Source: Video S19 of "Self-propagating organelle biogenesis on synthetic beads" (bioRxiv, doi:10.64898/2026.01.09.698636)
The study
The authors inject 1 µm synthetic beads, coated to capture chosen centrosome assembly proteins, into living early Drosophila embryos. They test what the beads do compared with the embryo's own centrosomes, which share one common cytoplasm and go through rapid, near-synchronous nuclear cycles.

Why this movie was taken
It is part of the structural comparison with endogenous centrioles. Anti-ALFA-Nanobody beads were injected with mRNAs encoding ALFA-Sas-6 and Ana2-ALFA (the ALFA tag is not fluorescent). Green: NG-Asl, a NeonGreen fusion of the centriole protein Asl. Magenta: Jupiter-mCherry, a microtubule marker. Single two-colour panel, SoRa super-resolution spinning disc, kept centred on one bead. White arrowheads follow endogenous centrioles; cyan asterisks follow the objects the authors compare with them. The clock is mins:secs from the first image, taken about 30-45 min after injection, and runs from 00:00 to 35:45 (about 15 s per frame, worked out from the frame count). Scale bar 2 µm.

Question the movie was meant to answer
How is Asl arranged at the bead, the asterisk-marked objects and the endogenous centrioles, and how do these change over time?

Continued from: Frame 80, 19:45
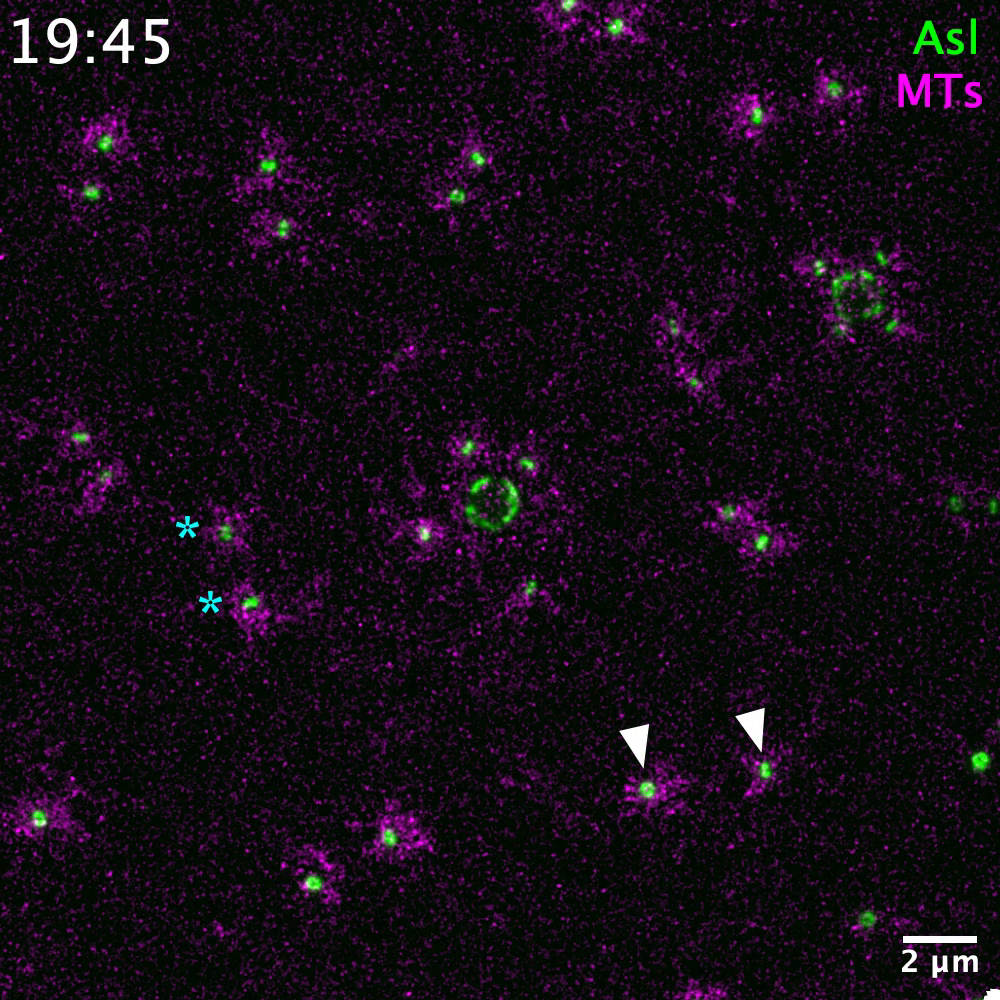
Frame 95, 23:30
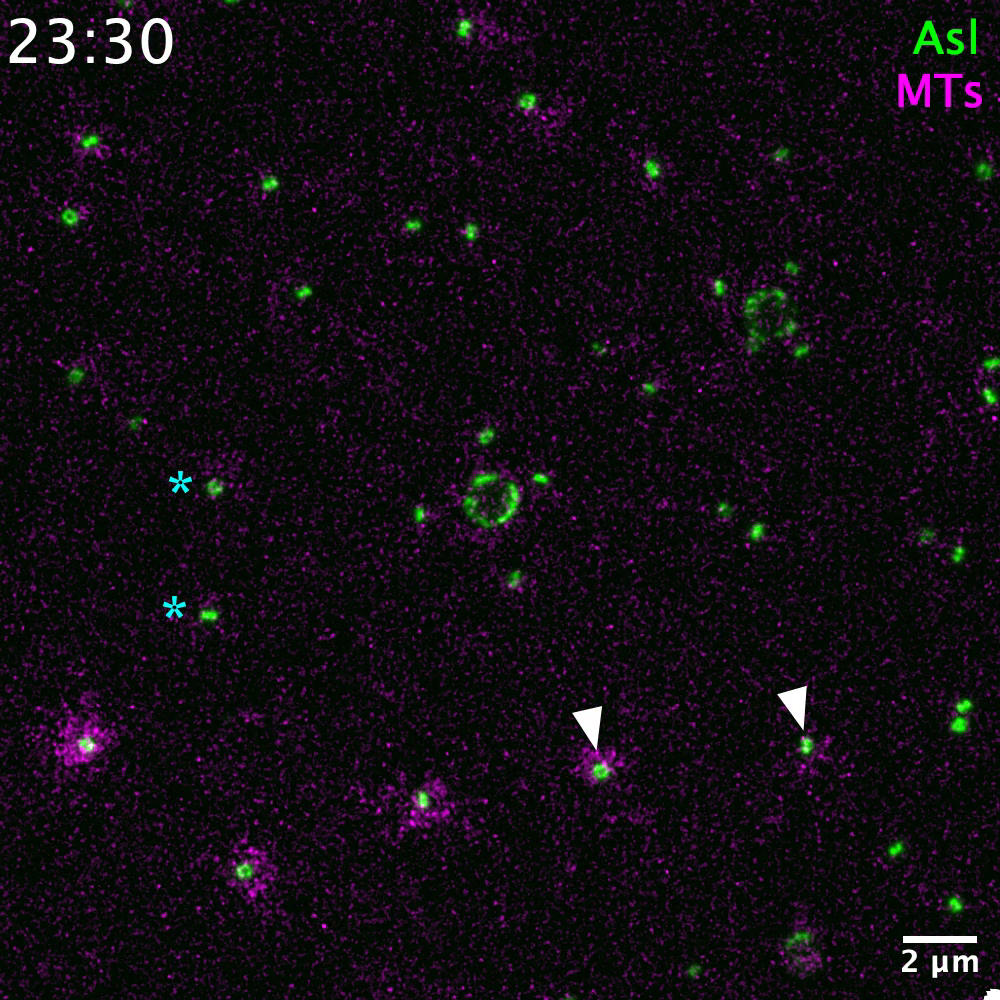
The embryo appears to be moving from interphase toward mitosis, and endogenous centrosomes begin to differ from the bead-derived assemblies. Jupiter-labelled asters shrink almost everywhere by 23:00. By 23:30 the arrowheaded centrioles and several bright neighbours, probably also endogenous, gain compact asters, while the asterisk pair and the foci around the bead stay nearly bare. A similar low preceded the last spindle, so this is probably mitotic entry, though no spindle is visible yet. The bead-derived units may recruit less pericentriolar material or lack signals from a nearby nucleus.

The arrowheaded partners move from 3.2 to 5.6 µm apart, fastest at first, whereas the asterisk pair slows near 3.5 µm. The four foci around the bead stay close, so release does not guarantee escape. The bead retains its Asl ring.

Asl forms a small ring at the upper asterisk and a bar at the lower, fitting end-on and side-on centriole-sized structures. Any new daughters could already be present but not yet carry Asl.

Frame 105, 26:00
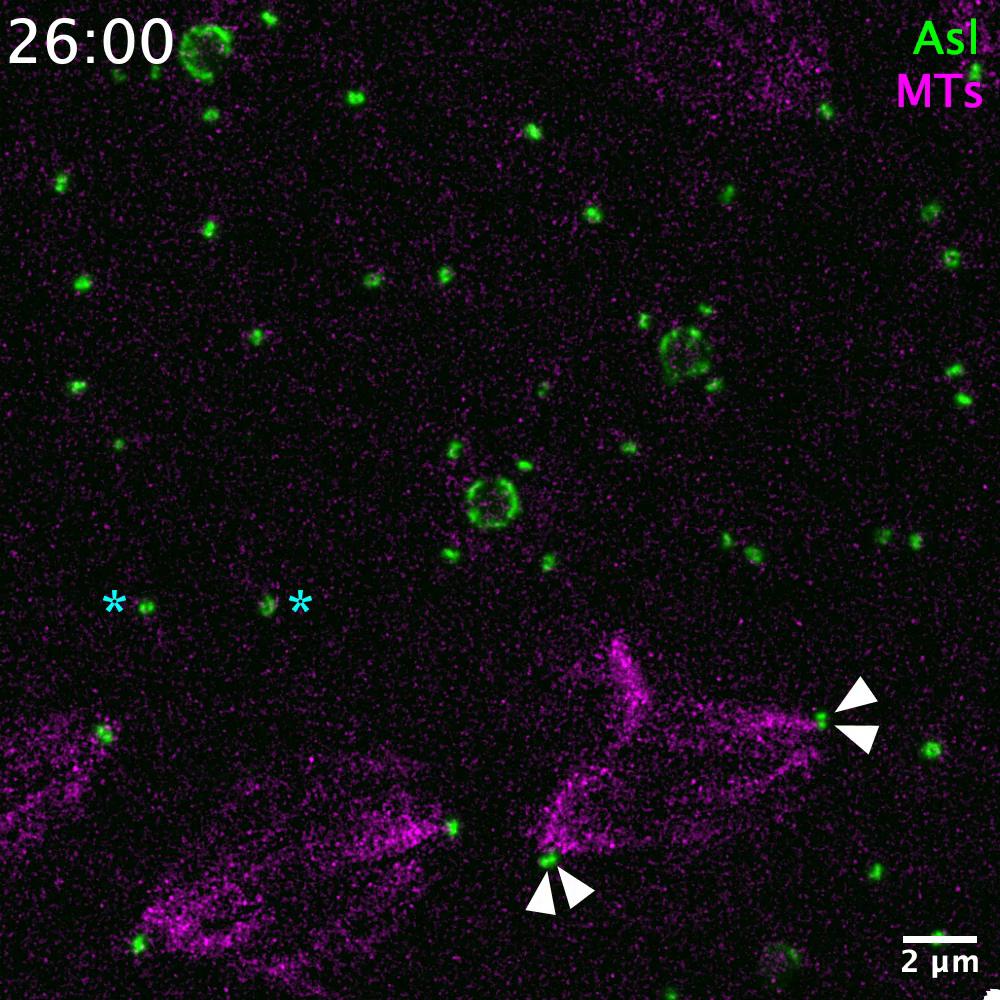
The embryo has entered mitosis, confirming the earlier reading of the asters. Jupiter-rich microtubules bridge the arrowheaded centrosomes by 24:45; their separation rises from 5.6 to about 8.3 µm by 25:15, then levels off, fitting a near-metaphase force balance, though chromosomes are unseen. Two bright neighbours build a second spindle, supporting their endogenous identity.

The arrowheaded spindle also develops a third, pole-like Jupiter array on the bead-facing side. At 25:00 its diffuse haze narrows to a point within a micrometre of one of the bead-derived foci. It then draws away and sharpens, its Asl-free tip about 1.3 µm from that focus at 25:30 and nearly 3 µm by 26:00. Probably this assembly briefly helped capture or anchor microtubules but was too weak to hold them, leaving a pole gathered by motors; in another embryo of the study, a spindle forms its third pole on a bead.

The lower marked pole changes from an Asl ring to an elongated body by about 25:15, consistent with a daughter acquiring Asl; the upper keeps the two-lobed bar it had in interphase, which a single side-on centriole could give. The asterisk pair closes to about 2.4 µm, then reopens to 3.3 µm while turning about a quarter circle, suggesting passive movement. It stays nearly bare of microtubules, as does the bead.

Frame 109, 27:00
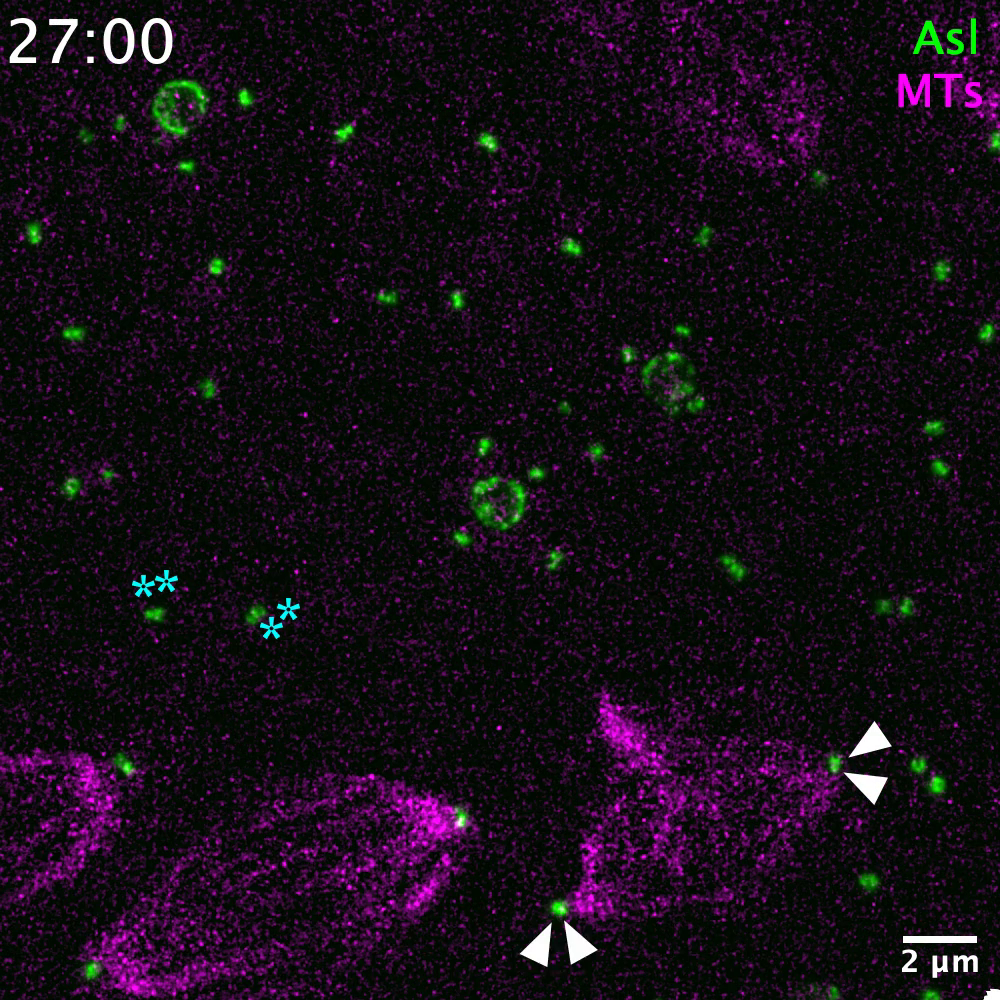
Mitosis advances unevenly in the shared cytoplasm. The neighbouring bipolar spindle lengthens steadily from about 9 to 10.8 µm, consistent with late metaphase or early anaphase, although chromosomes are unseen. The arrowheaded spindle stays near 8.3 µm. Its third, Asl-free array persists as a tapered pole with bundles joining it to the spindle body, making it effectively tripolar. Perhaps the extra pole diverts pulling and sliding forces, or faulty attachments delay anaphase; its centriole, if any, may lie out of focus.

The asterisk-marked assemblies appear to have duplicated again. The right unit gains a second asterisk at 26:30 and the left by 26:45, and Asl is elongated or two-lobed, as at the endogenous poles, although the lobes are barely resolved. Two foci around the bead also look two-lobed, supporting a shared programme in which daughters acquire Asl during mitosis. Neither the asterisk units nor the bead with its persistent Asl ring gains an aster, so apparent duplication remains uncoupled from strong mitotic microtubule organisation.

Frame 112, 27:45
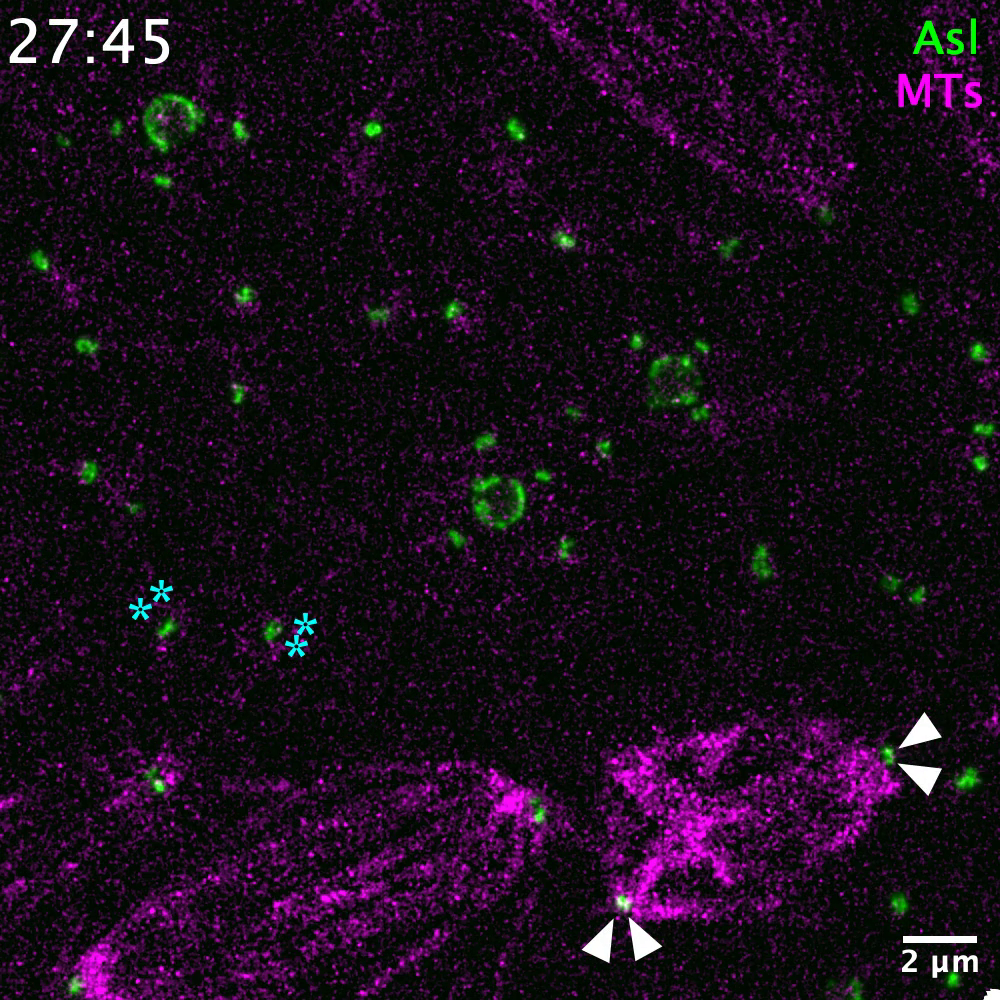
The neighbouring bipolar spindle is in anaphase, supporting the earlier reading. Its poles separate from about 10.8 to 13.4 µm, faster with each step, and its Jupiter-labelled bundles spread along the widening space, fitting anaphase B sliding, though chromosomes remain unseen.

The arrowheaded spindle stays near 8.3 µm but reorganises. Its third, Asl-free pole loses its tapered tip and is drawn into the spindle body, and thick bundles converge in an X-shaped array at the centre. With no centriole visible to anchor it, motors and crosslinkers may be folding this pole back in. However, the spindle is still not bipolar in form, and its chromosomes may be misattached or already segregating abnormally.

Mitotic exit may be starting elsewhere: several free foci gain small Jupiter patches, as at previous exits, and Asl at the neighbouring spindle's poles looks clearly paired. The asterisk units remain two-lobed and acquire only faint nearby signal, with no lasting change in spacing. The bead keeps its Asl ring and its four surrounding foci.

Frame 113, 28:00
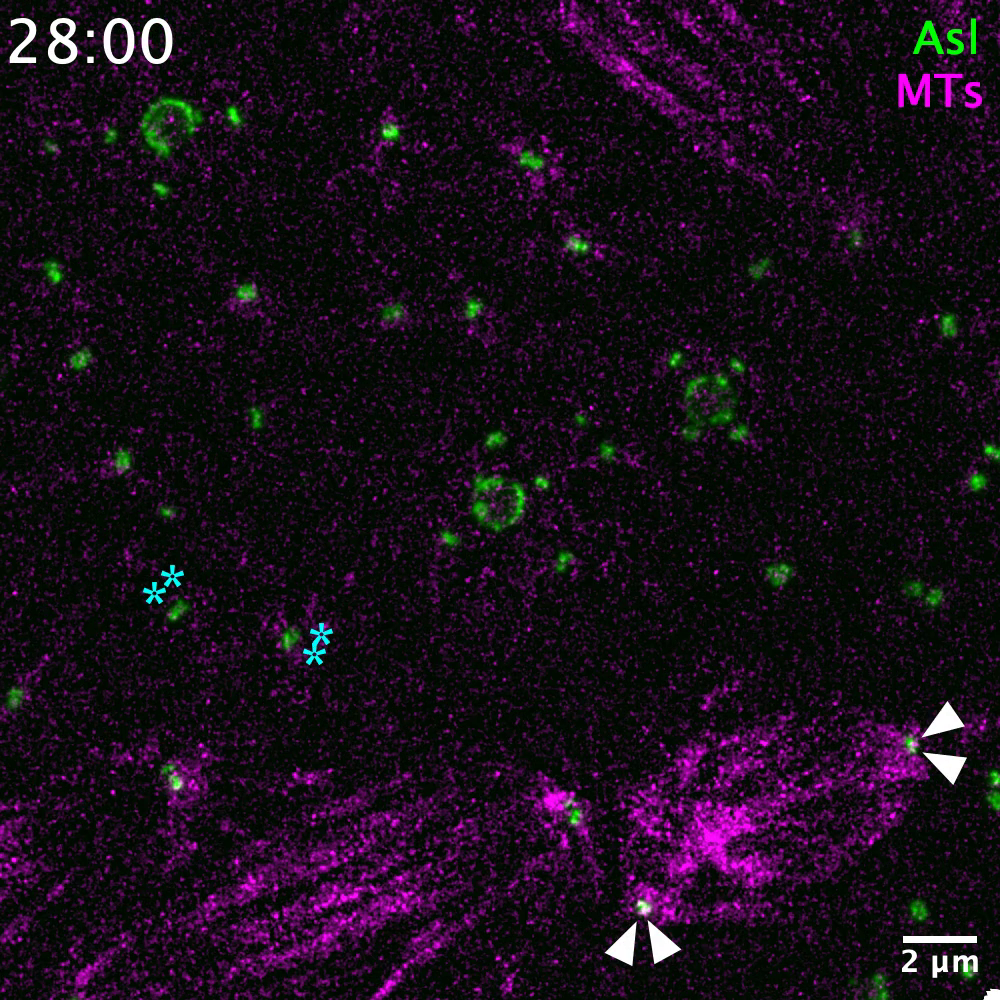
The mitotic exit suspected at 27:45 is now clearer at the spindles. In the neighbouring spindle, Jupiter-labelled bundles pull clear of the visible pole and leave a gap behind its paired Asl foci, as in the previous late anaphase; the opposite pole has left view. A spindle at the field's far edge shows a similar gap between its bundles and an Asl focus, fitting a shared cell-cycle drop in Cdk1 activity.

The arrowheaded spindle loosens too, but with little elongation (about 8.2 to 8.4 µm). The thick bundle joining one marked pole to the centre thins, and the Asl-free array fades into haze. The central knot remains, with finer bundles curving toward the other pole. Probably it is entering anaphase or exiting mitosis with its bundles still abnormally crossed, so chromosome segregation may fail, although chromosomes are unseen.

The asterisk units stay two-lobed and nearly bare of microtubules, and the bead keeps its Asl ring and surrounding foci, so neither has visibly responded yet.

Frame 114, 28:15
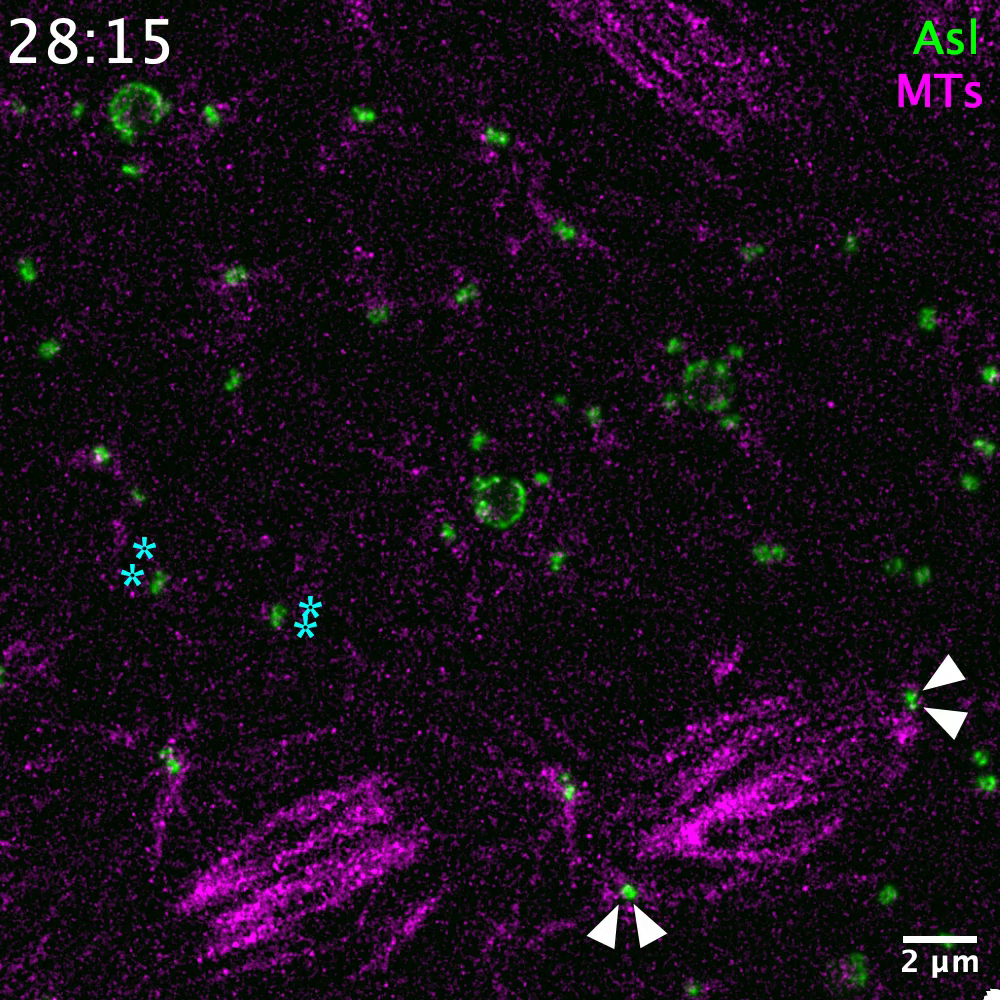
The arrowheaded spindle has now entered anaphase B, supporting the earlier suspicion of mitotic exit. After holding near 8.4 µm, its poles separate to about 9.2 µm within 15 s, and its Jupiter-labelled bundles pull away from both Asl-marked poles. Most bundles now run more nearly along the pole-to-pole axis, so sliding may be straightening the X-shaped array. The dense knot persists off-centre, however, with bundles fanning from it. An isolated, Asl-free Jupiter patch on the bead-facing side may be a remnant of the third pole. Chromosome segregation remains unresolved.

The neighbouring spindle is ahead: its bundles shorten abruptly into a bright central array, leaving about 4 µm to the visible pole, as at the previous telophase. A free Asl cluster nearby resolves into two foci about 0.5 µm apart, consistent with disengagement. The asterisk units stay two-lobed with only weak Jupiter signal, and the bead keeps its Asl ring and four nearby foci, still without a clear aster.

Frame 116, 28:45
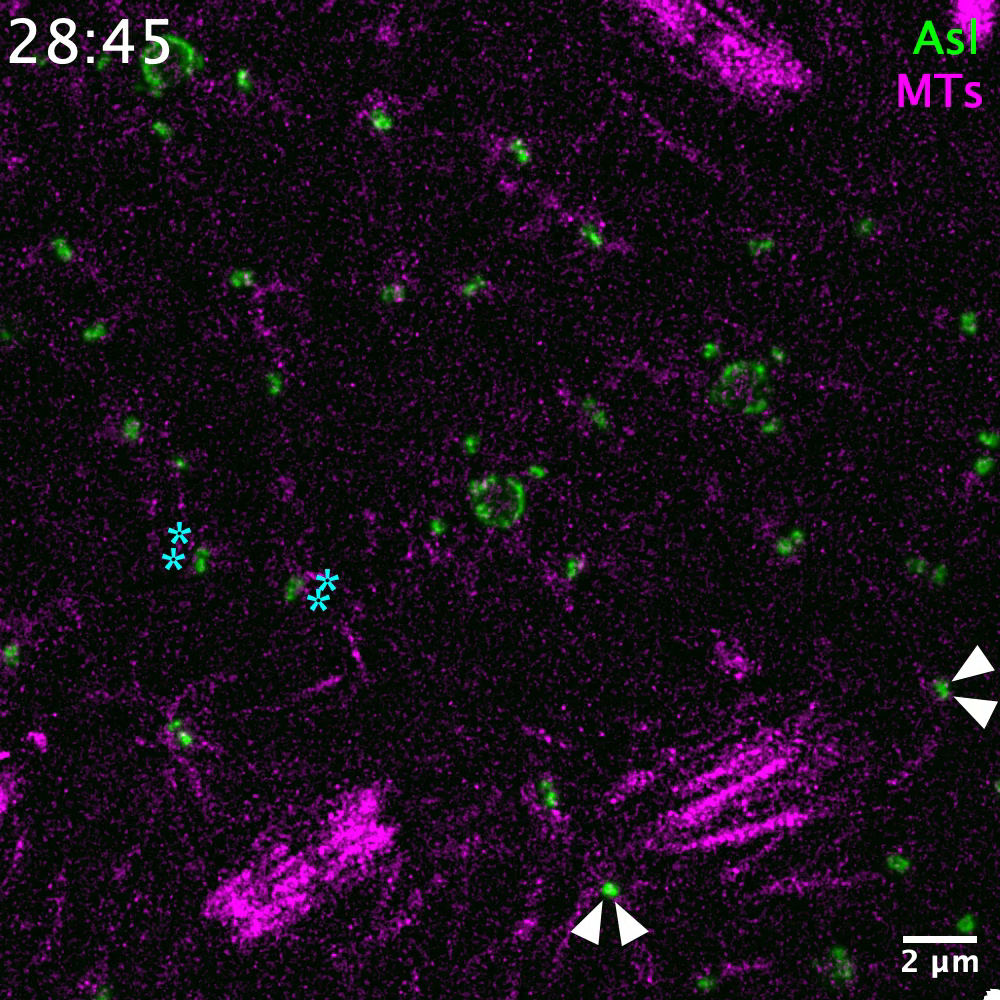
The arrowheaded spindle is now recovering a near-bipolar anaphase form. Its poles separate from about 9.2 to 10.1 µm, then to 10.5 µm, so elongation slows in the second step. The off-centre Jupiter-rich knot shrinks and is gone by 28:45, leaving several nearly parallel bundles with clear gaps toward both Asl-marked poles. Crosslinkers and sliding motors probably aligned the overlapping microtubules as Cdk1 activity fell. The isolated Asl-free patch persists, so the extra pole was probably not fully reabsorbed. A bipolar midzone does not guarantee correct chromosome segregation.

The neighbouring spindle's central array shortens from nearly 7 to about 5.5 µm and becomes denser, consistent with telophase.

The asterisk units approach, from about 3.4 to 2.6 µm, probably through passive movement, since neither has a clear aster. Each lengthens, its Asl lobes parting from about 0.3 to 0.35 µm while both marked spindle poles stay compact, so their disengagement may already be starting. The bead's Asl ring now bulges outward on one side, as before the earlier releases, suggesting a third round of budding at mitotic exit. One surrounding focus moves about 0.5 µm farther away, while the others largely stay put.

